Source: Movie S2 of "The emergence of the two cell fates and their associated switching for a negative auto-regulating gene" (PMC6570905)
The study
The authors built a synthetic gene circuit in Escherichia coli K-12 MG1655 in which the repressor TetR, fused to the fluorescent protein Venus, represses its own promoter. The circuit is a single copy in the chromosome. The inducer aTc (anhydrotetracycline) binds TetR and releases it from the DNA. They study how the inducer affects expression of this gene in single cells.

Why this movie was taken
It belongs to the time-lapse experiments following expression in growing, dividing cells. Strain MG::PR-8 T (a mutated operator version of the circuit), grown for 3 h with 1500 ng/mL aTc, then filmed on an agarose pad under flowing M9 medium with aTc at 37 °C, 100x objective. Single panel, greyscale; apparently the Venus fluorescence channel (not labelled), where brightness reports TetR-Venus level. One image every 5 min; the caption gives 375 min in total, but the file has 71 frames, some of them repeats, so exact frame times are unsure. No clock or scale bar.

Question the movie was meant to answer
How does TetR-Venus fluorescence in individual cells behave over time as they grow and divide under constant inducer?

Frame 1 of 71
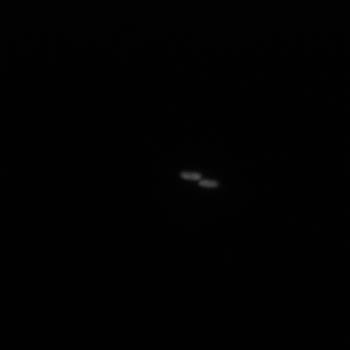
Each of these E. coli cells carries one chromosomal copy per genome of a gene that shuts itself off: TetR-Venus binds operator DNA at its own promoter and blocks transcription. aTc crosses the envelope, binds TetR and loosens its grip on the operator, so the promoter fires and makes more TetR-Venus, which then needs more aTc to neutralise it. The mutated operator in this strain probably alters how tightly TetR holds the promoter. Because Venus fusions are generally stable, a cell's level should reflect synthesis set against dilution by growth, with random partitioning and bursts of expression adding differences between cells. The experiment asks whether that balance stays steady, drifts or fluctuates within lineages under constant inducer.

After 3 h in aTc, both founder cells already contain TetR-Venus, with a modest signal of similar strength. They lie nearly pole to pole and are similar in length, so they are probably sisters from a recent division, which would also explain their matched levels through shared inheritance. The signal fills each rod without a dominant focus, as expected for a mostly cytoplasmic protein, though this cannot show how often the operator is occupied. One frame also cannot tell whether expression has reached steady state.

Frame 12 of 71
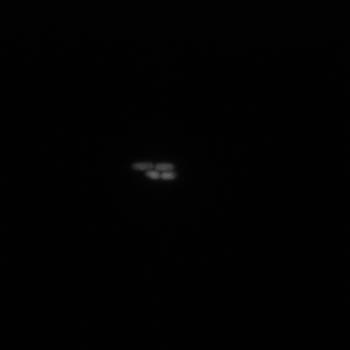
Both founders have grown and divided while TetR-Venus production kept pace with dilution. The two cells have become four, and on average they are as bright as the founders or slightly brighter; only the outer upper daughter is a little dimmer. Without new synthesis, doubling the biomass would roughly halve the concentration, so the promoter must still be firing under aTc.

The upper cell constricted first and separated its cytoplasm into two signal-filled rods. The lower cell was still elongating then and pinched at its middle a few frames later, so even probable sisters run slightly different division clocks. The Venus gap at midcell fits septum formation, which in E. coli is organised by the FtsZ ring. As the cells lengthened, the two lineages slid alongside each other.

The lower pair is now somewhat brighter than the upper pair, whereas the founders matched. The lower cell had already pulled ahead before it divided, which favours an early difference in expression between lineages, though crowding or focus could contribute. The lower daughters match closely, as expected from sharing one cytoplasm until division. The upper daughters differ by about a fifth, the brighter one lying against the lower pair, so part of its extra signal is probably light from those neighbours.

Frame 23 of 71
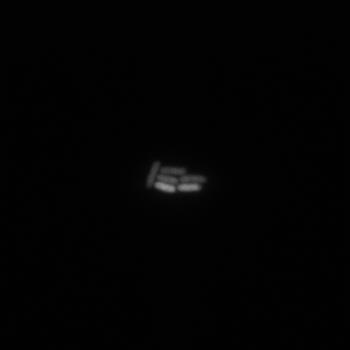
The two lineages are now separating in both TetR-Venus level and growth. Both upper cells constricted and divided, and their four daughters have since roughly doubled in length while keeping a modest, nearly steady level. The two lower cells have not divided. They lengthened only by about half over the whole interval, while the upper lineage more than doubled its total cell area, yet the lower cells brightened steadily by half or more, so their synthesis has outrun dilution. The lineage difference was therefore not just a sign of short, newly divided cells.

Slower growth probably contributes, because a stable protein accumulates when less new volume dilutes it. The causality could also run the other way, with high expression or a stronger aTc effect slowing growth, and a burst of promoter activity could add to either. Because the lower sisters brighten together, they probably inherited a shared state from their mother. All six cells share the same medium, so a difference in external aTc is an unlikely cause.

The leftmost daughter has swung crosswise, probably pushed as its elongating neighbours press against each other.

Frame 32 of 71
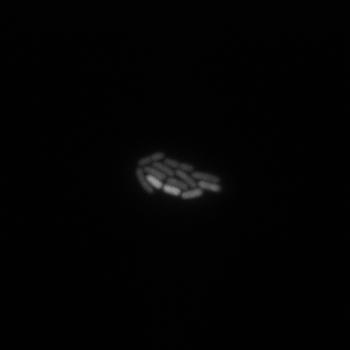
The bright lineage has now split into two TetR-Venus levels, so the state the lower sisters shared did not hold in both branches. Each sister constricted and divided. The daughters of the left sister became brighter still, while those of the right sister slipped to an intermediate level. Each new pair remains matched, as expected after sharing one cytoplasm, but the cousins differ.

Growth again tracks expression: the dimming pair has lengthened more than the brightest pair, and the upper lineage, faintest of all, has gone from four cells to ten, two of its members having just divided a second time. Faster dilution of a stable protein would produce this ordering. Promoter bursts or uneven intracellular aTc could also contribute, and high expression might itself slow growth, so cause remains unresolved. Because the pairs diverged within one generation under the same medium, a fluctuating state seems more likely than a fixed lineage difference such as a mutation.

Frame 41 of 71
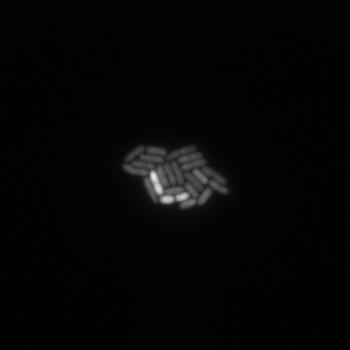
The intermediate branch is converging on the colony's usual TetR-Venus level, while its brightest cousins keep accumulating. Both intermediate cells divided, and their four daughters barely changed in signal while the faint lineage rose by about a quarter, so they fell from roughly one and a half times the faint level to about a fifth above it. Much of that shared rise came within three frames and also lifted the brightest cells, so it may be a change in imaging or a condition common to all cells. Either way the intermediate branch lost ground, which supports a transient, partly inherited state over a fixed mutation. Its daughters are not all alike: in the outer pair one matches the faint cells and its sister is about a third brighter.

The two brightest cells lengthened slowly, brightened further and divided last: one has just separated into two short daughters, and the other is still constricted at midcell. So high expression delays or accompanies slow division but has not stopped it. In the same interval the remaining six upper-lineage cells divided, making sixteen or more faint cells.

Autorepression should restrain a cell rich in TetR, so continued accumulation suggests that aTc still inactivates enough repressor, or that slow dilution outweighs any reduction in synthesis. Total Venus cannot distinguish free TetR from aTc-bound TetR.

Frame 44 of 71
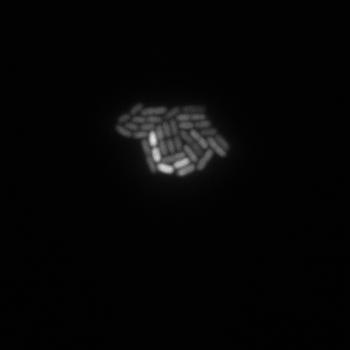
The brightest lineage has completed another division, and its TetR-Venus accumulation seems to be levelling off. The cell that was constricting has separated into two short, similarly bright daughters, so there are now four bright cells. The earlier pair has lengthened noticeably without becoming clearly brighter, and one of its members may even be slightly dimmer. Synthesis in these cells probably now roughly matches dilution, either because growth has picked up or because promoter output has fallen. The interval is too short to call this the start of relaxation.

Most of the faint lineage meanwhile divided or formed septum-like gaps within these few frames. Such clustered timing fits cells of similar age and growth rate after recent shared divisions. Daughters keep the faint level, as expected because division splits protein and volume together, leaving concentration unchanged.

The four intermediate-branch cells elongated without dividing and remain about a quarter to a third above the faint level, no closer to it than before, so their relaxation has paused. The colony still spans distinct expression levels under shared inducer.

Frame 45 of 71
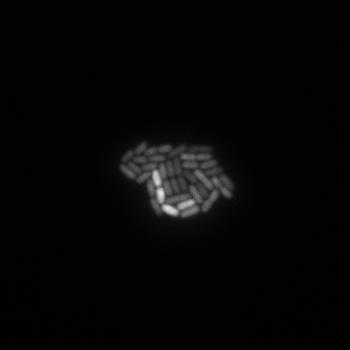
The TetR-Venus levels stay nearly steady while the colony keeps growing, so in most cells synthesis still matches dilution. The four brightest cells together gained about 6% in area, close to the faint cells' 7%, without clearly fading. Over this one step their growth does not look slow, so holding that level probably needs continued strong promoter output under aTc. In one end-to-end bright pair, the brighter cell dimmed slightly as the other brightened. Such small shifts could be focus or noise, so the possible dimming I noted earlier should not be read as relaxation.

Two elongated cells on the right flank, probably from the intermediate branch, now pinch at midcell, and one long faint cell at the colony's upper edge has separated into two daughters of similar level. The division clocks therefore continue on their own schedules across expression states. The colony's displacement as a whole, with its packing preserved, is stage movement rather than bacterial motility.

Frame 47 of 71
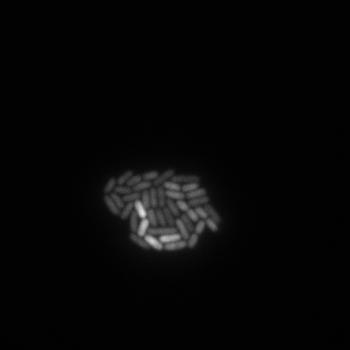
The brightest lineage still holds its high TetR-Venus state, although its four cells look dimmer now. They kept elongating, and three of them lost signal while the fourth roughly held its level. The colony has shifted a long way across the field, and faint cells on the same side dimmed to a similar degree while those on the opposite flank brightened, so uneven illumination accounts for the quartet's loss. Once that tilt across the colony is allowed for, the quartet has not faded relative to its neighbours, and its synthesis still covers dilution.

Three elongated cells on the right flank, probably of the intermediate branch, completed division almost together. Each pair of daughters is closely matched and keeps roughly its mother's level, so septation partitions TetR-Venus without resetting expression. Growth pressure is probably also buckling the end-to-end bright pair, which now bends at its junction.

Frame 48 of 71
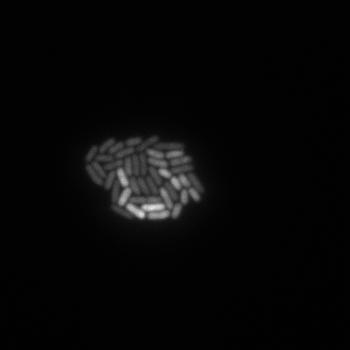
The intermediate branch on the right flank may be turning upward again in TetR-Venus. Several of its short, recently divided cells became brighter by about a fifth, as did a longer cell at the lower edge, while faint cells among them gained only a little. If this persists, their relaxation can reverse under constant aTc, as expected from fluctuating promoter activity. The contrast with faint neighbours makes uniform lamp drift unlikely, but one interval cannot exclude a focus or field-position effect after the colony's displacement.

The brightest quartet shows no trustworthy change. Its two end-to-end cells on the inner left side dimmed while the two along the lower edge brightened, but faint cells show the same left-to-right tilt, more weakly, so position in the field probably contributes to both shifts. A stable protein in cells growing by a few per cent per frame should also not fall this fast through dilution.

A long faint cell above the lower bright pair now shows a midcell gap, consistent with septation, and both halves keep its faint level.

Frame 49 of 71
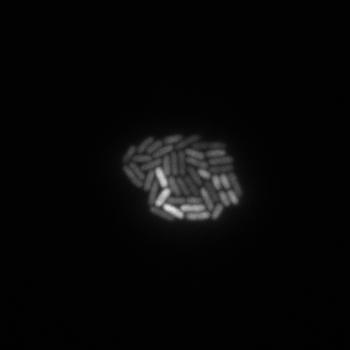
The intermediate branch has genuinely regained TetR-Venus, whereas the apparent split in the brightest quartet was not a change in promoter activity. The end-to-end bright pair on the inner left has brightened again while a lower-edge bright cell has dimmed, and faint cells show the same opposite shifts on the two sides, so uneven illumination or focus during the colony's jumps explains the swings. The colony now lies where it did four frames ago, and against that view the quartet and most faint cells are within about 5% of their former level, so the high state persists without fading.

The intermediate cells do not return to their former level. The right-flank cells and the less bright, long cell at the lower edge slipped a little in the last step, but remain about 15 to 25% brighter than four frames ago, while faint cells did not gain. They divided or grew in that time, so their synthesis must have outrun dilution. Relaxation in this branch can therefore reverse under constant aTc.

Division continues: a long faint cell at the upper right edge now shows a midcell gap, consistent with septation, and the septating cell above the lower bright pair has more clearly separated halves, both still faint. The short right-flank cells now lie more nearly parallel, probably as growth pressure packs them side by side.

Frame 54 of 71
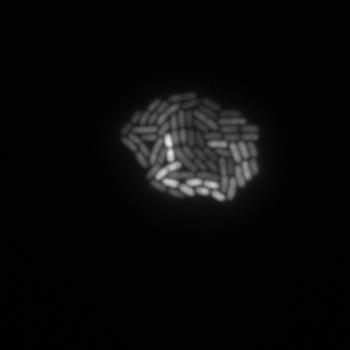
The brightest lineage keeps its high TetR-Venus state through another round of growth and division. The right-hand of its two lower-edge cells separated first, then the left-hand one, then the upper cell of the end-to-end pair. The last member has elongated markedly and is pinching at midcell. Daughters are about as bright as their mothers, so synthesis has replaced what growth diluted. These cells now grow only about a tenth more slowly than their faint neighbours. Slow growth alone therefore cannot sustain the state; the promoter probably remains strongly active under aTc.

The less bright cell at the colony's lower edge, a member of the intermediate branch, also divided, and its daughters now nearly match the bright cells beside them. Because adjacent faint cells did not brighten similarly, this looks like real accumulation, perhaps a burst of promoter output, and it carries that branch's renewed rise further.

Right-flank cells elongated while staying intermediate. Several faint interior cells divided without changing level, so distinct states persist together.

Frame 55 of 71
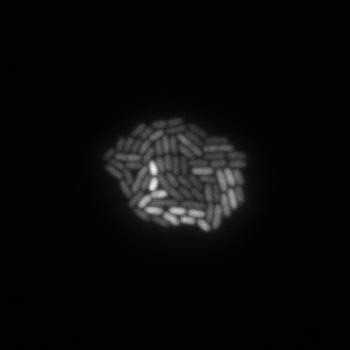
The brightest quartet has finished its round of division without losing its high TetR-Venus state. The last member has separated, making eight bright cells, and its daughters keep roughly their mother's level. The pair has also folded sharply at the new septum, probably because growing neighbours push the poles apart sideways once the shared wall no longer holds them in line. Other bright cells lengthened slightly without clear fading, so synthesis still covers dilution.

Several faint cells divided too: a diagonal one near the upper left, one in the interior, and one beside the right flank. A long cell at the upper right is now pinching at midcell.

The bright interior cell above the right flank dimmed while elongating, and two right-flank cells brightened slightly. The colony moved across the field again, so these opposite shifts may reflect illumination or focus and are not yet evidence of relaxation or bursts. The lower-edge daughters remain close to their bright neighbours, modestly supporting the real accumulation I proposed.

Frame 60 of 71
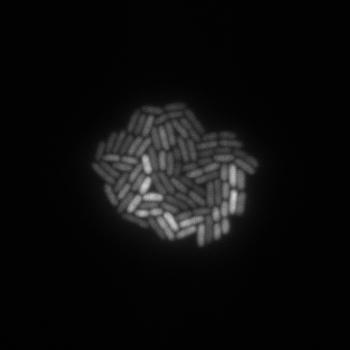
The high TetR-Venus state is now probably fading in its original lineage while emerging on the right flank. The bright cells of the inner left chain lengthened and dimmed, most clearly the uppermost, so dilution probably outran synthesis. Several lower-edge bright cells faded too, although one stayed bright. The left-hand one divided into two short daughters of similar level.

Two end-to-end cells on the right flank, descended from the intermediate branch, instead brightened by about a fifth as they elongated. Dilution alone would dim them, so their synthesis must have accelerated, perhaps through a promoter burst or more effective aTc inactivation of TetR. Cells alongside changed much less and the colony stayed nearly in place, which argues against illumination or focus.

Other right-flank cells divided into matched daughters while staying intermediate. The bright interior cell, a close relative of the two brightening ones, dimmed, lengthened and divided, so even within this branch levels now move in opposite directions. Such shifts under shared medium favour slow, heritable fluctuations over a permanent lineage difference.

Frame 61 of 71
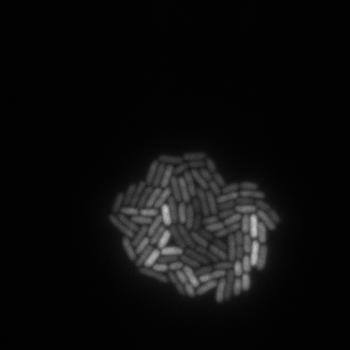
TetR-Venus stays high in the two end-to-end right-flank cells, so their recent brightening was not a one-frame flicker. They have kept that level while lengthening slightly, meaning synthesis still at least covers dilution.

Several lower-edge cells dimmed again, and two of the inner left chain did so more mildly, while its uppermost cell stayed bright. This drop is too abrupt for one interval of growth to dilute a stable protein that far. The colony also jumped across the field, so illumination or focus probably contributes, and I would not yet read it as promoter shutdown.

Division continues across expression states. One long lower-edge cell has separated into two, and its neighbour is pinching or separating near midcell. A long faint cell at the upper right edge and two fainter cells just inside the right flank also now show clear septum-like gaps. The halves are mostly similar in level, although those of the pinching lower-edge cell differ modestly, which one frame cannot distinguish from uneven focus.

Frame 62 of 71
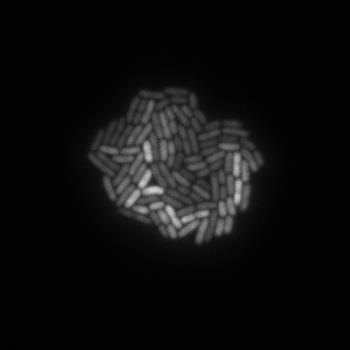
The lower-edge lineage has kept its high TetR-Venus state, and its last drop was probably not promoter shutdown. Several of these cells, and the lower members of the inner left chain, brightened again within one interval, too fast a swing for a stable protein to follow by growth and resynthesis alone. The colony jumped across the field again, so illumination or focus probably explains both the fall and the recovery.

The pinching lower-edge cell has now separated into two well-matched daughters, so the modest difference between its halves was probably uneven focus rather than unequal partitioning. Its long bright neighbour is constricting at midcell, and the lower of the two bright right-flank cells shows a similar pinch. The high state therefore still does not block septation. Both right-flank cells stay well above their neighbours; the upper one's slight dimming is within flicker.

Among faint cells, one at the top edge and one at the lower left edge now show septum-like gaps, with both halves keeping the faint level.

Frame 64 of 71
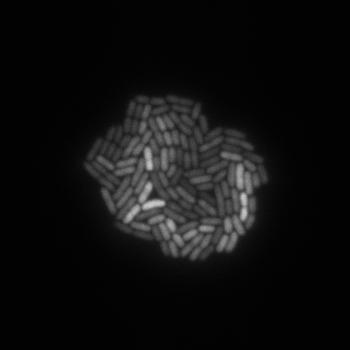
The high TetR-Venus state has passed through another septation on the right flank: the lower bright cell completed its pinch and now forms two short, matched daughters, about as bright as their mother. The bright cell above them lengthened and dimmed modestly over both intervals, so dilution may be overtaking synthesis there, even though the two cells had brightened together.

The lower-edge lineage is fading again. Its long constricting cell separated into two daughters dimmer than their mother, and neighbouring bright cells declined too. Septation itself should not lower concentration, so growth dilution, perhaps with less promoter output, is the likely biological cause. The first drop is steep, however, and the colony moved again, so illumination may exaggerate it. The inner left chain elongated while staying bright, so synthesis there still largely covers dilution.

Many faint cells in the upper part of the colony divided almost together, including a slightly brighter one near the upper left, and their daughters kept similar levels.

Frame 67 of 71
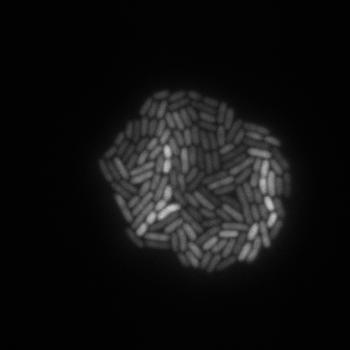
The high TetR-Venus state is passing through another round of division in the inner left chain and on the right flank, while the lower-edge lineage is losing it. In the inner left chain, three of the four bright cells have pinched and separated, the lower-left one first, while the fourth has elongated without dividing and is now among the brightest in the colony. Most daughters stay well above their neighbours, although those of the middle cell look dimmer than their mother, so dilution may be gaining there. On the right flank, the upper bright cell has also divided. The short pair below it has bent apart at its junction, probably under growth pressure, and remains bright.

The lower-edge lineage dimmed by about 15% as it grew, most of its eight cells taking part, whereas faint cells fell only slightly. Dilution has therefore outrun synthesis there, and the lineage now lies much closer to the faint level than its inner-chain cousins do.

A short intermediate cell just below the bright flank pair brightened progressively while lengthening, whereas the cell beside it did not. Its synthesis must therefore have outrun dilution, perhaps through a promoter burst, and local illumination is an unlikely explanation. Such opposite drifts under shared aTc again fit slow fluctuations inherited for a few generations.

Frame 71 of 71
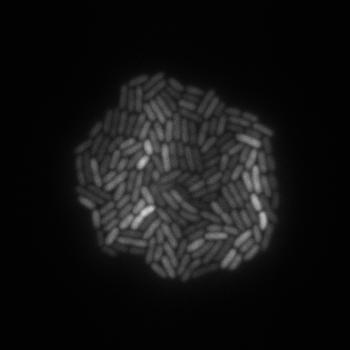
The high TetR-Venus state is fading in some branches and persisting in others. In the inner left chain, the middle cell's daughters and the lower-left pair dimmed as they lengthened, so dilution has probably overtaken synthesis. The upper pair stayed bright while folding at its new septum, and the undivided sibling elongated, remains among the brightest and now appears to pinch at midcell.

On the right flank, the short bent pair mostly held its level, but the recently divided pair above it dimmed. The short cell below, whose brightening I read as a possible burst, lost much of that gain as it grew, so its rise was brief or partly due to uneven illumination.

Several fainter interior cells and one at the left edge divided into similar daughters. At the end, constant aTc has not brought the colony to a uniform level: most cells sustain low expression while a minority carries high states for generations, consistent with slow fluctuations, though their molecular source remains unresolved.

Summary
TetR-Venus represses its own promoter, and aTc relieves that repression, so each cell's level reflects synthesis against dilution by growth. Times are approximate, assuming 5 min per frame. Two similar founders, probably sisters (frame 1), became four cells with no overall dimming by frame 12 (~55 min), so the promoter was active. By frame 23 (~110 min) the lower lineage had brightened while growing slowly; the upper lineage stayed faint and grew faster. By frame 32 (~155 min) the lower sisters' daughters had diverged. By frame 41 (~200 min) one branch had come down to about a fifth above the faint level, because the faint cells rose while it stood still, and the other was brightest. Between frames 45 and 49 the intermediate branch rose again by 15 to 25%. The bright quartet divided into eight still-bright cells by frames 54–55 (~270 min). By frame 60 (~295 min) these were fading, while two right-flank cells of the intermediate branch became as bright as any. The lower-edge half of the bright lineage then lost most of its excess (60–67), while part of the inner left chain stayed high. By frame 71 (~350 min) the colony was large and mostly faint, with scattered bright cells and small kin groups.

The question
Under constant inducer, TetR-Venus did not settle to one uniform level. Most cells kept a low level through growth and division, while a minority became much brighter, passed that state to daughters over several divisions, and then lost it in some branches. Division itself usually left daughters matched at about their mother's level. Frames 23–41 show divergence and convergence, 45–60 a renewed rise in a branch that had nearly converged, 54–55 inheritance, and 60–71 fading in some branches.

The movie answers the question partly. Heterogeneity, inheritance and reversal are clear, and the main branches can be followed by cell position from frame to frame. The field is darker toward its lower and right edges, so when the colony jumps, brightness changes at frames 47, 48 and 61 mislead; comparisons between frames at the same field position (45 and 49, 55 and 60) are safer. One colony, without a no-aTc or unmutated-operator comparison, cannot show what the inducer or the mutation causes. A companion colony of this strain at the same dose also ends with groups of bright cells beside dimmer ones.

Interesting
1. Brighter cells grew more slowly throughout, not only early: frames 29–41 gave 0.6–0.8 doublings in the bright lineage against 1.2 in the faint one, and 45–54 about 0.8 against 0.9. From 54 to 67 the lower-edge bright branch grew as fast as faint cells (about 1.3 doublings) and faded, while the inner left branch grew slower (0.9) and stayed brighter. Slow growth may raise a stable protein, or expression may burden cells; a model of bacterial growth lets noise pass both ways (PMC6192656). The association is fairly sure; its direction is unknown. Test: measure growth and Venus synthesis rates per lineage, with a constitutive second reporter.

2. The right-flank rise (45–60) occurred in a branch that had been elevated earlier and had nearly converged on the faint level. Cells may inherit something beyond visible TetR-Venus, such as aTc uptake or free-repressor level, or this may be an independent burst. The descent is fairly sure; the cause is open, and one branch is a single case. Test: track many colonies in full, correlating cousins, and change aTc abruptly to see whether kin respond alike.

3. End-to-end bright sisters folded at their junction after division (49, 55, 71). Growth pressure may buckle chains where new poles form a weak hinge. Folding is clear; its cause is probable. Test: film membrane-labelled cells on pads of different stiffness, comparing bright and faint pairs.

